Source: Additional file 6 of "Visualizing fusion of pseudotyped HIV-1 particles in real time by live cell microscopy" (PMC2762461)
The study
The authors use live-cell microscopy and single-particle tracking to study how retrovirus particles enter cells at the plasma membrane. They use HIV-1 particles pseudotyped with the envelope protein (Env) of ecotropic murine leukemia virus, and DFJ-8 target cells, which carry a high density of the receptor for this Env.

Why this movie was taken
It follows individual particles at high time resolution after contact with a cell. Particles were bound to fibronectin-coated glass and DFJ-8 cells were allowed to settle on top at 37°C. Green is Env.YFP (fusion-competent Env, in the viral membrane); red is MA.mCherry (the matrix domain of HIV-1 Gag, which lines the inside of the viral membrane). A spot with both labels looks yellow; not every particle carries both. The cells are not fluorescently labelled. Single-panel two-colour epifluorescence; a circle marks the particle of interest. Imaging began when the cell contacted the coverslip; the file is a section of about 35 s in 35 frames, about 1 s per frame (the caption gives 0.76 frames/s, which does not quite match). No clock or scale bar is visible in the supplied frames.

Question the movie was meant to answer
What happens, if anything, to the green and red signals of the circled particle over time?

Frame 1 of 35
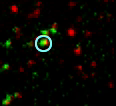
HIV-1 particles are held on fibronectin-coated glass beneath a settling DFJ-8 cell, so Env meets its receptor where the cell's underside touches the coverslip. Each particle is a lipid envelope studded with murine leukemia virus Env and lined inside by the matrix domain of Gag, around a core. Env normally binds the receptor, the cationic amino acid transporter CAT-1, then refolds and drives the viral membrane to merge with a cell membrane, either at the surface or after uptake into a vesicle.

The two labels follow different parts of this process. Fusion should let Env.YFP spread into the cell membrane, while MA.mCherry could stay with the membrane or core, or disperse into the cytosol. Uptake would more likely move both together, although YFP can dim in an acidic compartment while mCherry resists acid.

For now the circled particle still has a compact, bright Env signal beside and overlapping MA, consistent with an unfused virion. The two are slightly offset, but several other particles show a similar shift, so it probably reflects channel registration rather than separation. Neighbours carry both labels or mainly one, so a single-label spot is not itself evidence of fusion. The cell is unlabelled, so this frame cannot show whether it has engaged this particle.

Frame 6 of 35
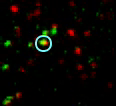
The circled virion remains intact by both measures over these roughly five seconds: it keeps its Env.YFP and its MA.mCherry, and it stays in place. The small changes in the overlap and outline of the two signals come and go from frame to frame, and neighbouring particles flicker in the same way, so they are not evidence of Env and matrix separating.

Had the viral membrane fused fully, Env should have been free to diffuse into the much larger cell membrane and the compact Env spot should have faded; it has not. The lack of movement also gives no sign of transport into the cell, and the particle is probably still tethered to fibronectin. Env may already be binding receptors or beginning to refold, since neither step need change the fluorescence. The particle could therefore be waiting for the cell, or already docked and not yet fused.

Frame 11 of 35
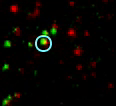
The circled virion still shows no sign of fusion or uptake. Through about ten seconds of the movie it holds a compact Env.YFP signal, with MA.mCherry overlapping it on the same side, and it stays where it was. Its total MA varies by only about a tenth from frame to frame, so no matrix is leaving. The dim double-labelled particle beside it is less steady: its Env more than halves in single frames and returns, which shows that a one-frame Env dip need not mean fusion.

The tracked virion's steady Env argues against a fully opened fusion pore through which Env has spread, and gives no hint of an acidic compartment dimming YFP. It does not exclude hemifusion, in which only the outer lipid leaflets merge: Env's transmembrane subunit, TM, crosses both leaflets and would stay on the particle, with matrix still enclosed. In other work on murine leukemia virus, receptor binding is followed by rearrangement of the disulfide bond joining TM to the surface subunit, SU, before fusion [PMC11575397]. A functional Env tolerates YFP only within SU [PMC5182179], so the steady signal also suggests that most SU has not been shed. The virion could be docked before that step, or not yet touched by the cell.

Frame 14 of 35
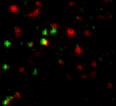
The virion is still intact about 13 seconds in: Env.YFP remains concentrated in one spot, MA.mCherry still overlaps it on the same side, and the particle holds its place among its neighbours. The circle is gone in this last frame, but those neighbours identify the same virion. Its overlap looks slightly brighter now, a change within the flicker already seen and not a gain of either protein.

The nearby Env-bearing particles also persist, so there is no sign of a shared wave of fusion beneath the cell. That fits fusion as a particle-by-particle event, in which several Env trimers must probably engage receptors and refold close together before a pore opens. Retained MA adds little against a small pore, because matrix can stay anchored to the membrane by its fatty-acid tail. The steadily compact Env remains the stronger evidence that the viral membrane has not merged fully with the cell's.

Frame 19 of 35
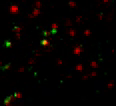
The tracked virion still holds Env.YFP and MA.mCherry together in one place about 18 seconds in. Its Env stepped down to roughly 70% of its early level about four seconds ago and is near half in this last frame, while MA is little changed. The Env-rich neighbours have lost a similar share, so this is probably YFP bleaching plus flicker and not yet Env spreading into the cell membrane. Only a loss beyond theirs, with MA retained, would support fusion.

The dim double-labelled particle beside it has gone. Its Env vanished first, at about 15 seconds, while MA stayed; MA halved a second later and disappeared by about 17 seconds. That order suggests fusion, with Env leaving before matrix, more than simple release from fibronectin, which should remove both together. The particle is faint and its Env had dipped before, so acid dimming after uptake followed by movement away also remains possible.

A bright MA spot on the other side stretched into two lobes and then lost about two-thirds of its signal, leaving a faint blur beyond it. Probably two matrix-bearing particles overlapped and one is now moving off, perhaps pulled by the cell.

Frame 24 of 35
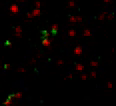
The tracked virion now shows its first specific loss of Env. Its Env.YFP broadened at about 19 seconds, then fell in one frame from about two-thirds of its early level to a quarter, and has stayed between roughly a sixth and a third for four frames. MA.mCherry holds nearly steady in the same place. The Env-rich neighbours also dim, but most keep about half their early signal or more, so bleaching or focus drift cannot explain this step.

Some Env has probably left while matrix, anchored by its fatty-acid tail, remains. Env could be escaping through a fusion pore into the cell membrane, or SU could be separating from TM and taking its YFP along, a step that other work places before fusion [PMC11575397]. The remaining Env fluctuates, which could be a stalled event or a second virion in the same spot. The faint Env between this virion and its upper neighbour could be protein spreading, but the neighbour's own signal is also irregular. Acid dimming of YFP remains possible, though the particle shows no transport.

Elsewhere, the matrix-bearing particle that broke away from the bright spot reaches a dim MA spot, brightens it about threefold, and then draws apart from it. It carries no clear Env, so this is movement of a matrix particle and not a local gain of matrix.

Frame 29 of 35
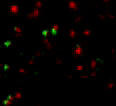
The tracked virion now completes its Env loss and begins to lose matrix. Env.YFP recovered only partly at about 24 seconds, to less than half its early level, so part of the earlier loss was real. In the next frame it fell to about a twentieth and has been absent since, while MA.mCherry was still bright in place. Matrix then halved a second later and by about 28 seconds is a stretched remnant, near a quarter of its early signal.

The order Env first, matrix second fits full fusion: the last Env diffuses into the cell membrane or leaves with shed SU, and then matrix escapes through a pore into the cytosol or along the membrane. No Env halo appears around the site, as expected if a single virion's Env is diluted below detection. Detachment or defocus should remove both labels together, and the two Env-rich neighbours above keep theirs. Acid dimming of YFP would not explain the matrix loss, though uptake followed by movement out of focus is not excluded. Env left in two steps, so two overlapping virions are also possible.

The mobile matrix particle moves on again and merges with a third MA spot by about 27 seconds, which shows that something, probably the cell, is carrying particles beneath it.

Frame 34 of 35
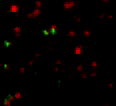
The fused-looking virion now loses the rest of its matrix, and its Env has not come back. The MA.mCherry remnant, about a quarter of the early signal, held for several seconds and drew into a compact spot at about 29 seconds. In the next frame it fell by about four-fifths, and it is barely above background now. Env.YFP has been absent for about eight seconds, far longer than any earlier dip.

Matrix therefore left in two abrupt drops with a plateau between them, not one smooth fade. A first pool may have escaped when a pore opened, while the rest stayed on the merged membrane before dispersing; alternatively two virions shared the spot and released their matrix one after the other. Other dim MA spots persist, making bleaching unlikely, but the remnant may have been carried out of focus on a moving membrane or vesicle.

The two Env-rich neighbours keep both labels. A matrix-bearing particle further left shows no clear Env in the last frame, but its small Env spot has come and gone throughout. Env in the lower cluster is also weak now, at the end of a gradual decline with its matrix preserved, which looks like bleaching. Neither establishes a second fusion. The tracked virion's sequence favours full fusion; without a cell marker or core label, entry itself remains unproven.

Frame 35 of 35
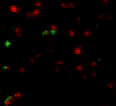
The tracked virion shows no recovery: its site holds only a trace of MA.mCherry close to background and no compact Env.YFP, now about nine seconds after the last Env vanished. The Env-rich neighbours above keep both labels, so the complete loss remains particular to this virion among the bright Env-bearing particles.

Env is a little clearer again in the lower cluster, so part of its weakening a frame ago was flicker. Over the movie, though, Env there and in one particle on the far left has fallen by well over half while their matrix stays. That gradual loss is probably YFP bleaching, although slow escape of Env is not excluded. The matrix-bearing particle further left has only stray Env beside it. None of these gives a firm case for a second fusion.

Over the whole movie, the virion kept both labels for about 20 seconds, lost most Env in one step, lost the remainder about five seconds later, and then lost matrix in two drops. The likeliest reading is full fusion, with Env leaving before matrix, although two overlapping virions could also give paired steps. The preceding wait may cover receptor engagement and Env refolding, but its true length is unknown because this is a section of a longer recording. Uptake out of focus is possible, and the unlabelled core's fate is unseen.

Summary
HIV-1 particles carrying murine leukemia virus Env wait on fibronectin beneath a settling DFJ-8 cell. Env normally binds the cell's receptor, refolds and merges the viral membrane with a cell membrane. Env should then spread into that membrane, and matrix should lose its enclosure.

For about 20 s the tracked virion held Env.YFP and MA.mCherry together in one place, its Env dimming no more than its neighbours' did. Env then fell in one frame from about two-thirds to a quarter of its early level, fluctuated below half for five frames, and fell to background at about 25 s while matrix was still bright. Matrix halved at about 26 s, held near a quarter to a third until about 29 s, then almost vanished in the next frame. Env-rich neighbours dimmed gradually, probably by YFP bleaching, but kept visible Env, and most matrix spots persisted, so neither bleaching nor a field-wide focus shift explains the loss. The likeliest process is full fusion. Times assume 1 s per frame; the caption's rate would lengthen them by about a third.

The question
The tracked virion loses both signals, Env.YFP first and MA.mCherry after it. Frames 1 to 20 show both labels. Frame 21 brings the first large Env loss, frame 25 a partial recovery, and frame 26 bright matrix almost without Env. Matrix halves in frame 27, remains as a remnant to frame 30, and is nearly gone from frame 31.

The movie answers clearly that both signals are lost and in which order, but only partly what the loss means. In other work, fusion at the cell surface dilutes a viral membrane dye until it disappears, whereas fusion with an endosome leaves it as a spot [PMC10510587]; by analogy, full Env loss would suit fusion at the surface. Two cautions apply. Functional YFP insertions in this Env sit in its surface subunit [PMC5182179], so shedding of that subunit could remove YFP before a pore opens. Ecotropic virus entry in most cells studied needs acidified endosomes [PMC3523128], so uptake with YFP dimming, then movement out of focus, remains possible. The site of fusion, release of the core and infection are not shown.

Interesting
1. Env and matrix each left in two steps, with about five seconds between the Env steps and four between the matrix steps. One virion may have lost separate pools of each protein, or two virions may have shared the spot and fused in turn. Confidence in the steps is moderate, in the cause low. Faster simultaneous two-colour TIRF imaging with calibrated single-particle brightness, and a matrix mutant lacking the fatty-acid tail, would separate these.

2. The tracked virion lost its labels while brighter Env-bearing neighbours within a few particle-widths kept theirs. Local receptor contact or the number of active Env trimers may set the wait. The difference is clear; its cause is a guess. Labelling the cell membrane and receptor, and measuring waiting times from contact with varied Env density and fusion-defective Env, would test it.

3. A dim neighbour also lost Env first, at about 15 s, and its matrix within the next two seconds. This may be an earlier fusion with the same order, but the particle was faint and its Env had flickered. Confidence in the loss is fairly high, in fusion low. A membrane dye, a core label and endocytosis inhibitors would help.

4. A matrix-bearing particle without clear Env broke away from a bright spot and passed two other matrix spots in turn. It was probably carried by the cell or moving along its membrane, so a spot that brightens or dims need not be gaining or releasing protein. The movement is clear; the force behind it is unseen. A labelled cell membrane or actin would show what carries it.

